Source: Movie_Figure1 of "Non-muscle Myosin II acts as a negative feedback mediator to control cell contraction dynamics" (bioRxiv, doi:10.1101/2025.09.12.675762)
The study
The authors use live imaging, simulations and perturbations of the myosin-activating kinase ROCK1 in adherent human U2OS cells to ask how the signal network around the small GTPase Rho, its activator GEF-H1 and non-muscle myosin II controls cell contraction.

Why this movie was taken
It is the basic description of the stimulated network, without ROCK1 perturbation. One representative U2OS cell on collagen-coated glass is filmed by TIRF microscopy, which shows signal at and close to the plasma membrane of the attached cell surface. Left panel: mCitrine-GEF-H1 C53R, a mutant that does not bind microtubules; it is expressed to stimulate the network and, because GEF-H1 binds active Rho, also serves as a readout of local Rho activity. Right panel: the same cell, mTurquoise-myosin IIa heavy chain. In both, brighter means more protein at the membrane. Both panels are greyscale. Imaging started 42 h after plating; one frame every 8 s (7.5 per min), clock printed from 00:00 to 23:04 min:sec. Scale bar 10 µm.

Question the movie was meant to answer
How do the GEF-H1 and myosin IIa signals at the attached cell surface behave over space and time, and how, if at all, do they relate to each other?

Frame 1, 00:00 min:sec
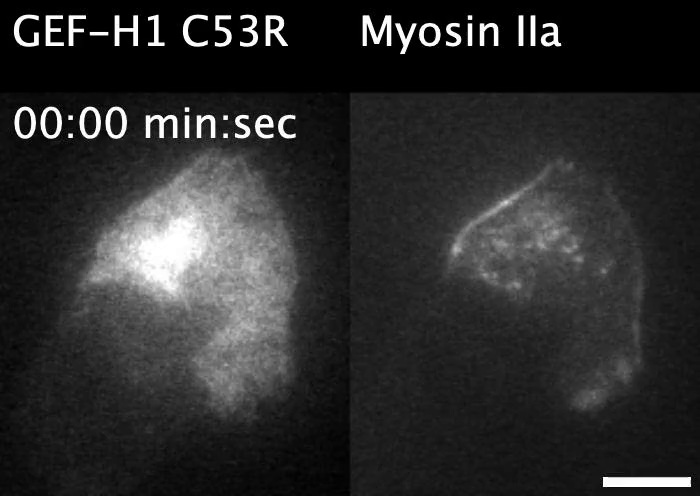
The U2OS cell controls contraction at its attached surface through a signal network in which GEF-H1 loads Rho with GTP, active Rho switches on ROCK, and ROCK promotes myosin II light-chain phosphorylation, so that myosin assembles into filaments that pull on actin. Other work suggests that active Rho binds GEF-H1 and recruits more of it to the membrane (positive feedback), while myosin can restrain GEF-H1, a slower negative feedback. Such a loop could generate pulses or waves. Microtubules normally sequester GEF-H1; the C53R mutant escapes this hold, so the network is stimulated throughout, and the movie tests whether GEF-H1 and myosin vary together, in sequence or independently.

At the start, GEF-H1 is already unevenly distributed: one intense patch in the broad part of the cell stands out from a weaker, diffuse signal, probably marking locally high Rho activity, although closer membrane apposition could add to it. Myosin IIa has a different pattern. It forms a taut-looking cable along one edge, a fainter one along the opposite edge, clusters partly within and around the GEF-H1 patch, and an accumulation in the narrow lobe, where GEF-H1 is only moderate. The two therefore overlap only partly; one frame cannot show which leads.

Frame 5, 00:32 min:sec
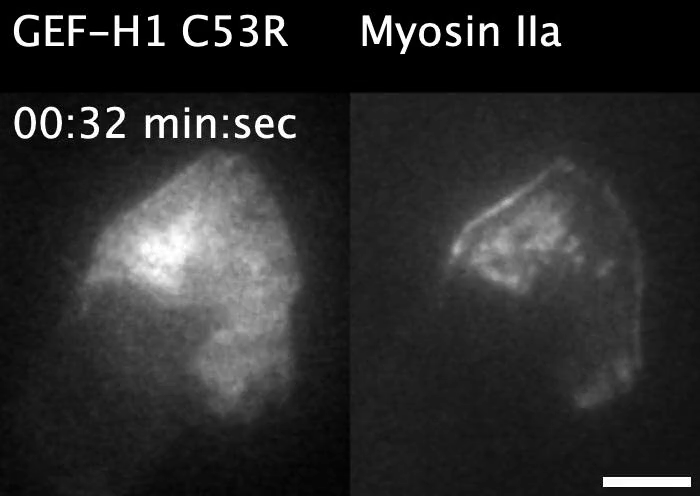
Myosin IIa is accumulating where GEF-H1 was already concentrated, while GEF-H1 there begins to leave the membrane. Over 32 s the separate myosin clusters in the broad part of the cell fill in to a brighter, more continuous meshwork around and within the GEF-H1 patch. The patch itself dims and its most intense core shrinks. The surrounding GEF-H1 signal changes less, so uniform bleaching is unlikely to explain all of the loss.

This order fits Rho activity driving myosin assembly through ROCK with a delay of tens of seconds, followed by myosin restraining GEF-H1, but the start of the patch was not seen and one episode cannot prove cause. The clusters roughly hold their positions, so new filaments probably assemble or are recruited there rather than being swept in. The edge cable persists and myosin in the narrow lobe weakens slightly, so the rise is local. The cell outline barely moves: no clear contraction accompanies it yet.

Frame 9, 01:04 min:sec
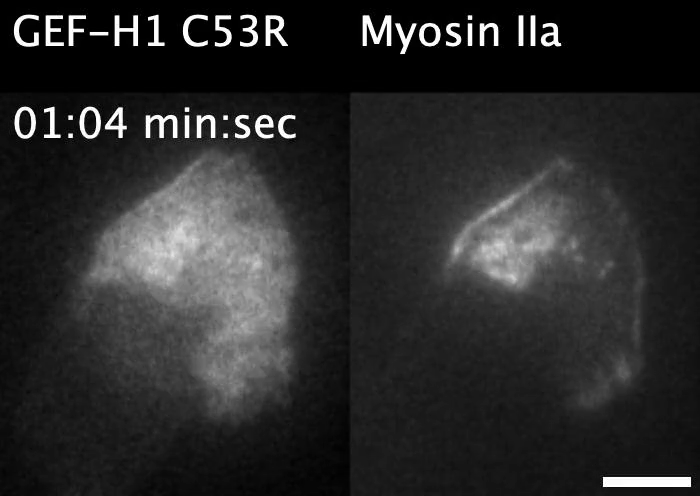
The network is moving into the late part of this pulse: GEF-H1 keeps leaving the membrane while myosin IIa stays assembled. The GEF-H1 patch fades steadily through the interval until it is only slightly brighter than its surroundings, so local Rho activity has probably fallen. The myosin meshwork does not fade with it. It intensifies toward the concave margin of the broad part and grows more diffuse on the side toward the cell's apex.

Myosin outlasting its upstream signal fits a delayed response, since filaments take time to disassemble and light chains to be dephosphorylated. High myosin during the GEF-H1 loss also fits negative feedback, although GTP hydrolysis on Rho, promoted by GAPs, could end the pulse by itself. The shift within the meshwork may reflect local filament turnover or modest compaction by contraction; these frames cannot separate them. The cell outline and edge cable hold, so any contraction remains internal, and myosin in the narrow lobe weakens a little further.

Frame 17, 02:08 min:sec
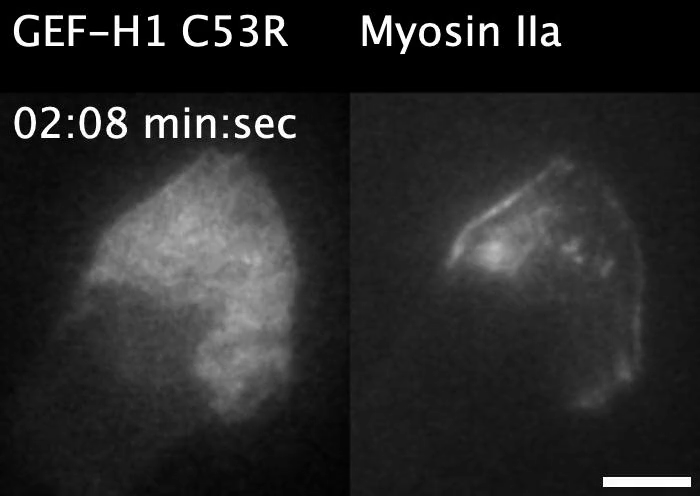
The pulse is ending in sequence: GEF-H1 returns to baseline first, and myosin IIa then disassembles over the following tens of seconds. The remaining GEF-H1 patch disappears within roughly the first 25 s and leaves a nearly even signal, so local Rho activity has probably fallen to the level of its surroundings. The myosin meshwork is still close to its peak at that point. It then shrinks into a compact focus, losing its border at the concave margin, its side toward the inner clusters and its extension toward the apex, and the focus itself dims.

With less Rho-ROCK drive, myosin phosphatase probably gains the upper hand and filaments come apart. The remaining focus lies more than a micrometre closer to the edge cable than the meshwork's earlier centre, but the texture within it shifts by only a few tenths of a micrometre. Loss that spares the cable side therefore explains most of the change, and large-scale contraction of the network little of it. The small clusters outside the meshwork and the edge cables largely persist, suggesting more stable myosin there. GEF-H1 does not rebound yet, so myosin decline has not immediately restarted the cycle, and the cell outline barely moves.

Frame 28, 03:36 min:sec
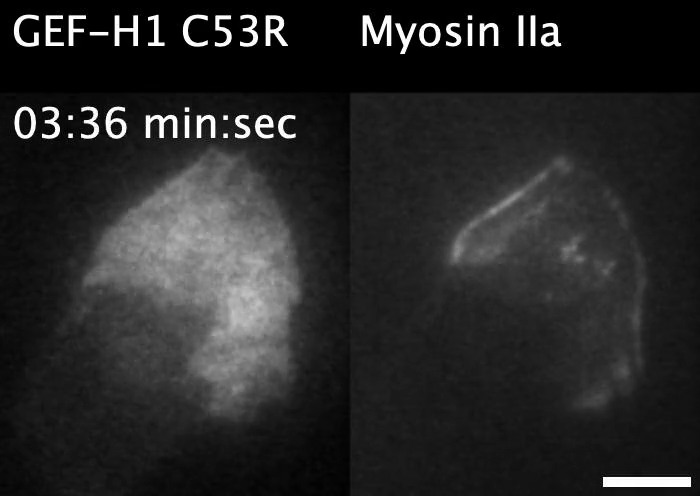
The first pulse has now run its course, and the network is probably starting a second one elsewhere. In the broad part, the myosin IIa focus fades gradually over about 90 s until only a faint streaky remnant lies beside the edge cable. This is much slower than the loss of GEF-H1, as expected if filaments outlive the Rho signal that built them. The cable and the small clusters persist, so this is selective disassembly rather than bleaching.

GEF-H1 stays nearly even for most of the interval, then concentrates toward the end where the broad part joins the narrow lobe. Local Rho activity is probably rising there through positive feedback. Myosin is sparse at this site and has not clearly increased, which fits GEF-H1 leading; closer membrane apposition remains possible. The old site, though largely cleared of myosin, has not re-fired, so low myosin alone does not trigger a pulse. The outline still barely moves.

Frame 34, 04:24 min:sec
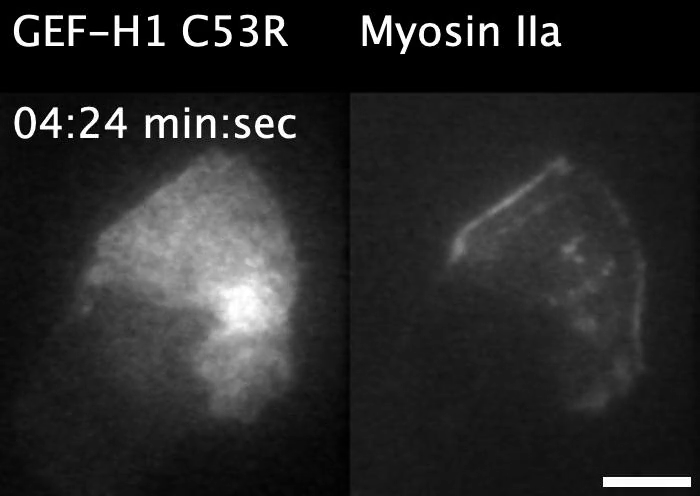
The second pulse is in its rising phase, and this time its onset is visible: GEF-H1 builds up first and myosin IIa begins to follow. At the junction of the broad part and the narrow lobe, GEF-H1 climbs over 48 s into an intense patch that also grows outward, from about 20 to nearly 40 µm², while more distant membrane brightens only slightly. Such local growth fits active Rho recruiting more of its own activator and drawing in adjacent membrane. The patch's centre shifts by well under a micrometre, so it expands around a fixed site rather than travelling, and something probably limits its spread, such as Rho inactivation by GAPs.

Myosin is nearly absent there at first. Faint clusters emerge within and beside the patch after roughly 30 s and are clearer by the end, as expected if ROCK-driven filament assembly lags Rho. The separate timing also makes closer membrane apposition alone an unlikely explanation. GEF-H1 has not yet fallen, so any myosin inhibition is still too weak to end the pulse. Meanwhile the first pulse's myosin remnant beside the edge cable fades further, without a new GEF-H1 patch there.

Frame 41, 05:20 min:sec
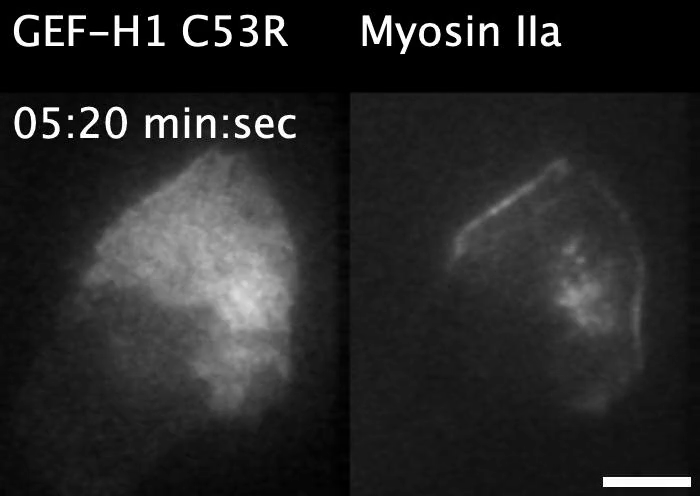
The second pulse has passed its GEF-H1 peak, and myosin IIa is still accumulating as its upstream signal declines. At the junction of the broad part and the narrow lobe, GEF-H1 peaks at about 04:32, then steadily leaves the membrane until only a moderately bright patch remains. The sparse myosin clusters there meanwhile grow and merge into a compact meshwork, still prominent at the end. Myosin's peak therefore trails that of GEF-H1 by at least about 45 s.

With the onset captured this time, the sequence of GEF-H1 rise, myosin rise and GEF-H1 fall strengthens the case for Rho-driven assembly followed by delayed inhibition, though GAPs could still end the pulse alone. The meshwork forms mainly in the patch and on its side toward the broad part, so assembly probably depends on local actin as well as Rho. The stretch of the fainter edge cable beside the junction also sharpens and brightens modestly, so the pulse may be adding myosin to the nearby cable too. Myosin in the narrow lobe weakens while the other cable persists, and the outline shows no marked contraction.

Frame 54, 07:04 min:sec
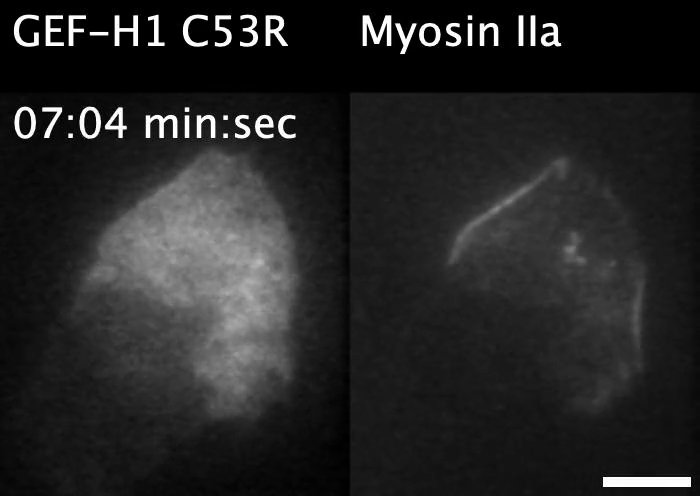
The second pulse ends as the first did: GEF-H1 leaves first and myosin IIa disassembles afterwards. At the junction of the broad part and the narrow lobe, GEF-H1 falls close to its surroundings within about 16 s, leaving only a weak residue, while the myosin meshwork is at its peak. The meshwork then fades: about half of it is gone by roughly 06:10, a faint haze remains at 06:32, and little is left by 07:04. Repeating this order at a different site suggests that it is a property of the network, probably with fast Rho inactivation and slower filament turnover. The loss begins on the side away from the fainter edge cable, so the last haze lies a couple of micrometres nearer that cable, yet the meshwork's texture hardly moves. That favours uneven disassembly over transport.

A few compact clusters toward the apex outlast it, as do the edge cables, so the cell also holds more stable myosin that needs no local GEF-H1 peak. The cable stretch beside the junction is now about a quarter brighter than before the pulse, so some newly assembled myosin probably becomes stable there. The junction does not re-fire after myosin clears, consistent with a lasting refractory state or a need for a new trigger. By the end, GEF-H1 is slightly raised between these clusters and the fainter edge cable, possibly an early pulse but too weak to call. The outline barely changes.

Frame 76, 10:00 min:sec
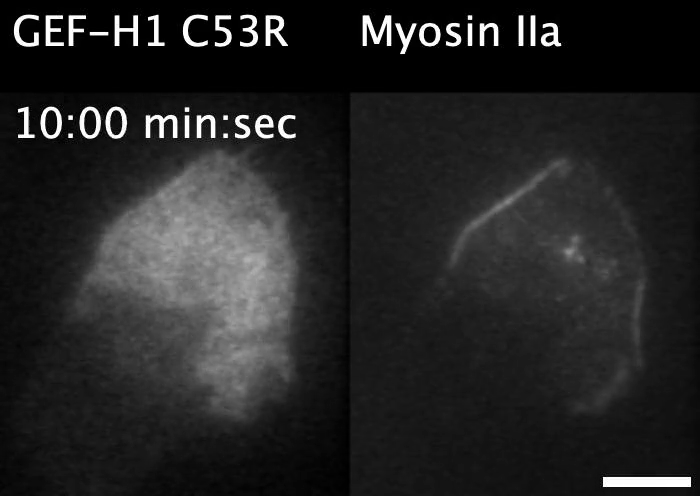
The network rests for almost three minutes: neither the earlier pulse sites nor any other region builds a new intense GEF-H1 patch, and no myosin IIa meshwork assembles. GEF-H1 stays almost evenly spread over the attached membrane, so the slight rise suspected at 07:04 did not grow into a pulse. The small clusters between the persistent focus and the fainter edge cable become only slightly clearer, perhaps a weak myosin response to that rise.

Free GEF-H1 is evidently still present, so its availability alone does not fire pulses. This fits an excitable network, in which local Rho activity must probably cross a threshold before positive feedback takes over, better than a clock-like oscillator. Both old sites have little myosin yet stay quiet, so any refractory state outlasts visible myosin, or a trigger is missing.

The edge cables and the focus persist without a GEF-H1 peak, probably sustained by basal Rho-ROCK activity and slow turnover. The outline changes little.

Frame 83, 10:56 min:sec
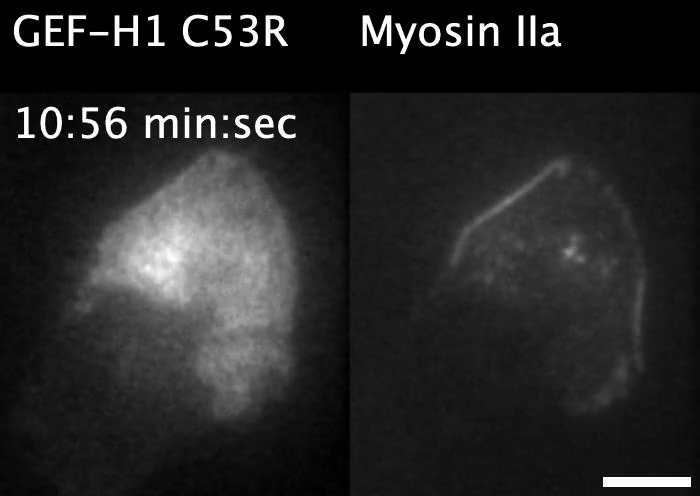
The network leaves its rest and fires a third pulse, with GEF-H1 again leading. In the broad part, near the concave margin and overlapping or close to the first pulse site, GEF-H1 stays even until about 10:16, rises weakly and diffusely by 10:24, then concentrates into an intense patch over the next 30 s. This slow start followed by steep local growth fits Rho activity crossing a threshold, after which positive feedback takes over. What tipped it over is not visible.

Myosin IIa follows: faint clusters become noticeable from about 10:40 and denser by 10:56, within the patch and toward the edge cable. This lag of roughly 15–30 s resembles the second pulse. GEF-H1 has not yet declined, so any inhibition by this sparse myosin is still weak.

Firing here about nine minutes after the first pulse ended suggests this region's quiet state was reversible. The persistent myosin focus and edge cables change little, so the new assembly is local.

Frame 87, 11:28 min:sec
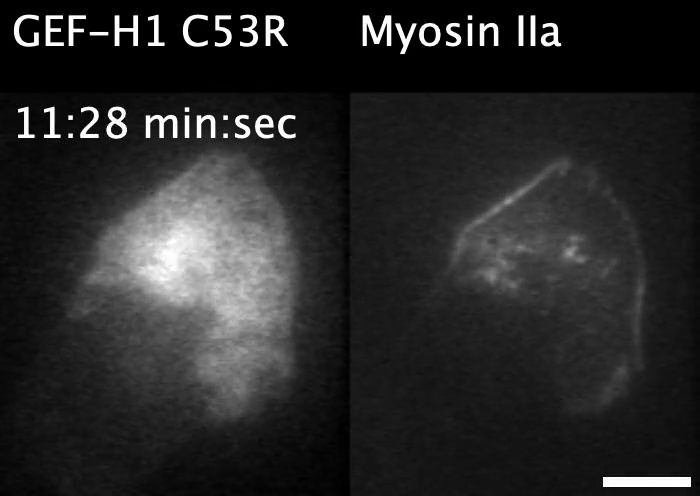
The third pulse is near its GEF-H1 plateau and beginning to spread while myosin IIa is still assembling. Near the concave margin, the GEF-H1 patch extends a few micrometres toward the apex by about 11:12 and its centre shifts more than a micrometre inward by 11:28. By then GEF-H1 is also weakly raised over the membrane leading to the junction with the narrow lobe and at the junction itself. Positive feedback has probably recruited neighbouring membrane into the pulse before inactivation catches up.

Over the same 32 s, the faint myosin clusters grow steadily into bright, irregular aggregates, as expected if filaments keep assembling while Rho and ROCK remain active. They lie mostly on the patch's flank toward the edge cable. There GEF-H1 stops rising at about 11:04 and slips back slightly, while its inner side keeps brightening. Local inhibition by myosin could produce this opposition, but so could uneven actin or a gently spreading Rho signal.

In the patch's core GEF-H1 remains high despite the added myosin, so any inhibition must be delayed or need more myosin. The outer cable, the persistent focus and the outline change little.

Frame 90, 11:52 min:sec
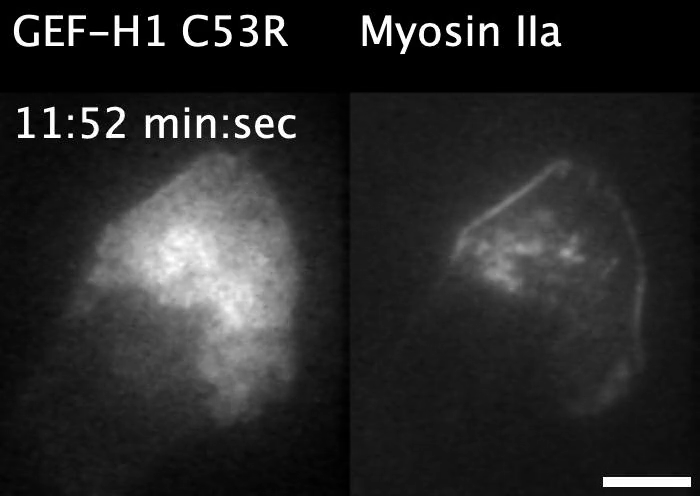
The third pulse is spreading: Rho activity probably rises at the junction with the narrow lobe while myosin IIa keeps building at the original site. GEF-H1 brightens at the junction by 11:36 as a partly separate focus. The membrane between then fills in, so by 11:52 a broad band of GEF-H1 runs along the concave margin. This looks less like a smoothly travelling front than like a neighbouring region being tipped over threshold, perhaps by active Rho or GEF-H1 diffusing from the first patch, though an independent ignition is possible. The junction is also the second pulse's site, so its quiet state was reversible after about six minutes.

At the original patch, the GEF-H1 core becomes more diffuse and slightly weaker, while the myosin aggregates thicken and join toward the persistent focus. That fits inhibition beginning to catch up. At the junction, myosin is still sparse, so GEF-H1 again appears first. The cables and outline change little.

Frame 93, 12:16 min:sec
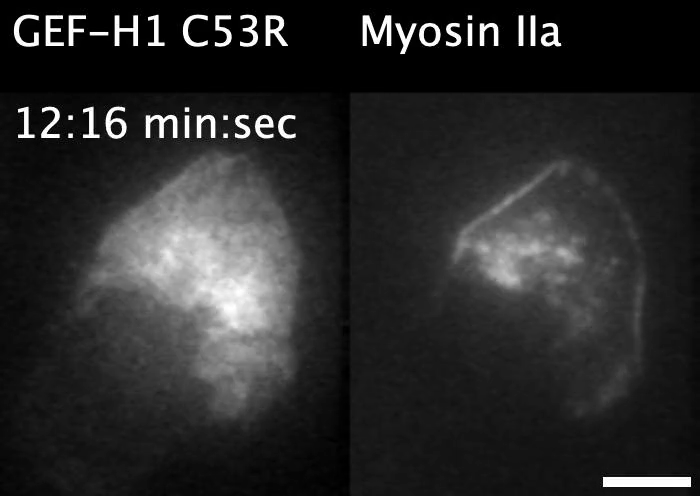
The third pulse now travels along the concave margin as a sequence, with GEF-H1 in front and myosin IIa behind. Over 24 s the GEF-H1 maximum moves from the original patch to the junction with the narrow lobe, where it becomes intense and compact, so Rho activity there has probably risen through its own positive feedback. The original patch dims steadily, most clearly by 12:16, and GEF-H1 is lost mainly where myosin has become brightest and most continuous. That match in place and time fits delayed inhibition by myosin, though GAPs could also end this phase.

At the junction, diffuse myosin appears by about 12:00 and forms faint clusters by 12:16, roughly 30–50 s after GEF-H1 became clearly raised there, a lag like that of the second pulse. Because each site repeats the same order, the shift looks like successive activation of neighbouring membrane rather than one patch sliding along. The edge cables persist, and no marked contraction of the outline is evident.

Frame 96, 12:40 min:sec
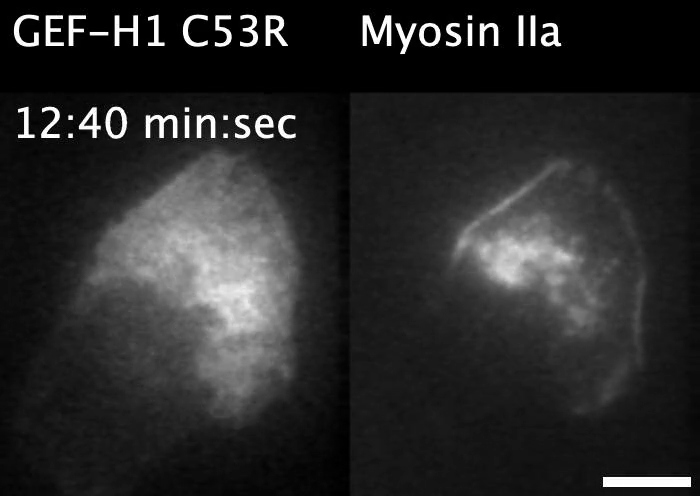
The two parts of the third pulse are now at different stages: the original site is shutting down its Rho signal under a mature myosin IIa meshwork, while the junction with the narrow lobe is just past its GEF-H1 peak. At the original site GEF-H1 keeps leaving the membrane, and by 12:32–12:40 its weakest part is a notch at the concave margin, with only a diffuse remnant toward the apex. This notch lies within or beside the meshwork, which brightens and merges into a compact mass over the same 24 s. That supports local inhibition by myosin, although the match is not exact and GAPs remain an alternative.

At the junction, GEF-H1 stays high but loses its sharp core by 12:40, while the faint myosin clusters become distinct and extend the meshwork along the margin. Assembly still follows Rho with a delay. The new clusters grow in place, arguing against transport from the older mass. The meshwork's compaction may include contraction, but the overall outline changes little.

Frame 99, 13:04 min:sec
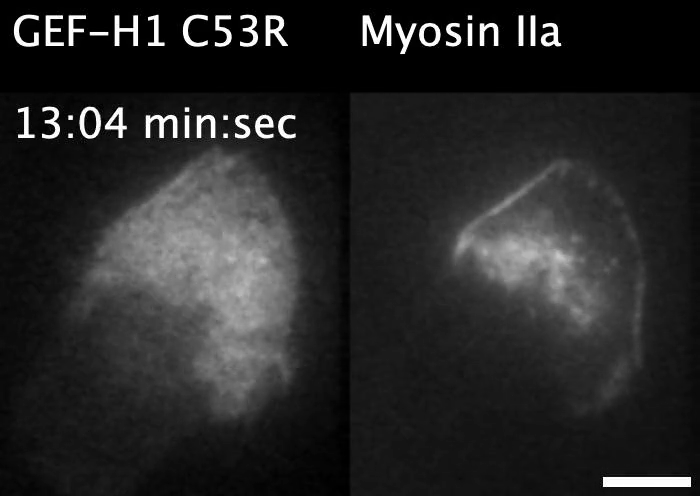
The third pulse is now shutting down at the junction with the narrow lobe, while its myosin IIa has already begun to decline at the older site. At the junction, GEF-H1 leaves the membrane steadily, keeping only a moderate focus at 12:56 and nearly matching its surroundings by 13:04, so local Rho activity has probably fallen there too. Myosin at the junction stays assembled and becomes somewhat more continuous during this loss, repeating the delayed order and again fitting either myosin feedback or inactivation of Rho by GAPs.

At the original site, the compact myosin mass dims and loosens, as expected once Rho-ROCK drive has been low for tens of seconds. Myosin's decline thus follows the same site-to-site order as its assembly. The GEF-H1 notch there becomes indistinct although considerable myosin remains, so myosin does not simply exclude GEF-H1; its inhibition may be partial or depend on its activity. The edge cables persist and the outline changes little.

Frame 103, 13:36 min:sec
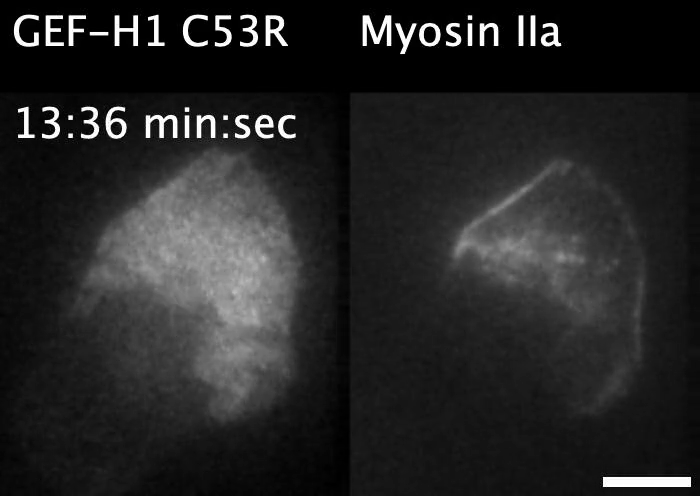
With GEF-H1 back near its resting level, the network enters the last phase of the third pulse: myosin IIa disassembles across the whole meshwork. Over 32 s the myosin mass at the original site and its extension to the junction with the narrow lobe both dim steadily and lose their dense clusters. They fade within much the same footprint, so filaments probably come apart locally, as myosin phosphatase outweighs the reduced Rho-ROCK drive, rather than being carried away.

The junction assembled its myosin later but is already down to a faint haze, while the original site keeps a streaky remnant. The earlier note's site-to-site order therefore holds for the start of decline, not its completion; the older, denser meshwork probably simply had more filaments to lose.

GEF-H1 stays nearly even and builds no new patch as myosin falls, so relief from myosin again does not immediately re-fire the network. The persistent focus and edge cables remain, which argues against bleaching, and the outline changes little.

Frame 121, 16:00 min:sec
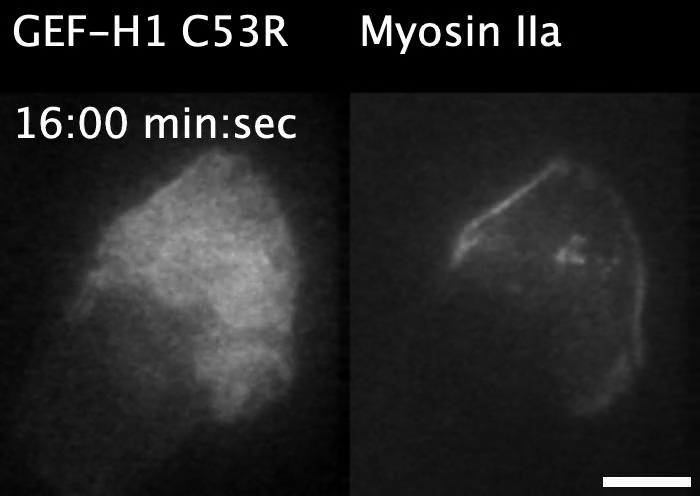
The third pulse runs out and the network returns to rest, as GEF-H1 stays almost even over the attached membrane while the remaining myosin IIa meshwork comes apart. The haze at the junction with the narrow lobe is largely gone by about 14:00–14:24. The streaky remnant at the original site lasts longer, shrinking toward the corner of the edge cable and becoming very faint by about 15:36. Myosin therefore outlives its local GEF-H1 signal by up to two minutes or more, a slow tail like that of the first pulse. The remnant's texture hardly shifts during the early part of the fading, so uneven loss probably explains more of the shrinkage than transport toward the cable; filaments nearest the cable may be stabilised by tension or denser actin.

The cable corner itself stays thicker and brighter than it was just before this pulse, so some pulse-assembled myosin probably joins the stable pool there. The persistent focus does not fade with the meshwork but resolves into a sharper, hooked cluster, so this pool probably turns over under different control, perhaps basal ROCK activity. Both former sites are nearly clear of pulse-assembled myosin without re-firing, again suggesting that a new pulse needs more than relief from inhibition.

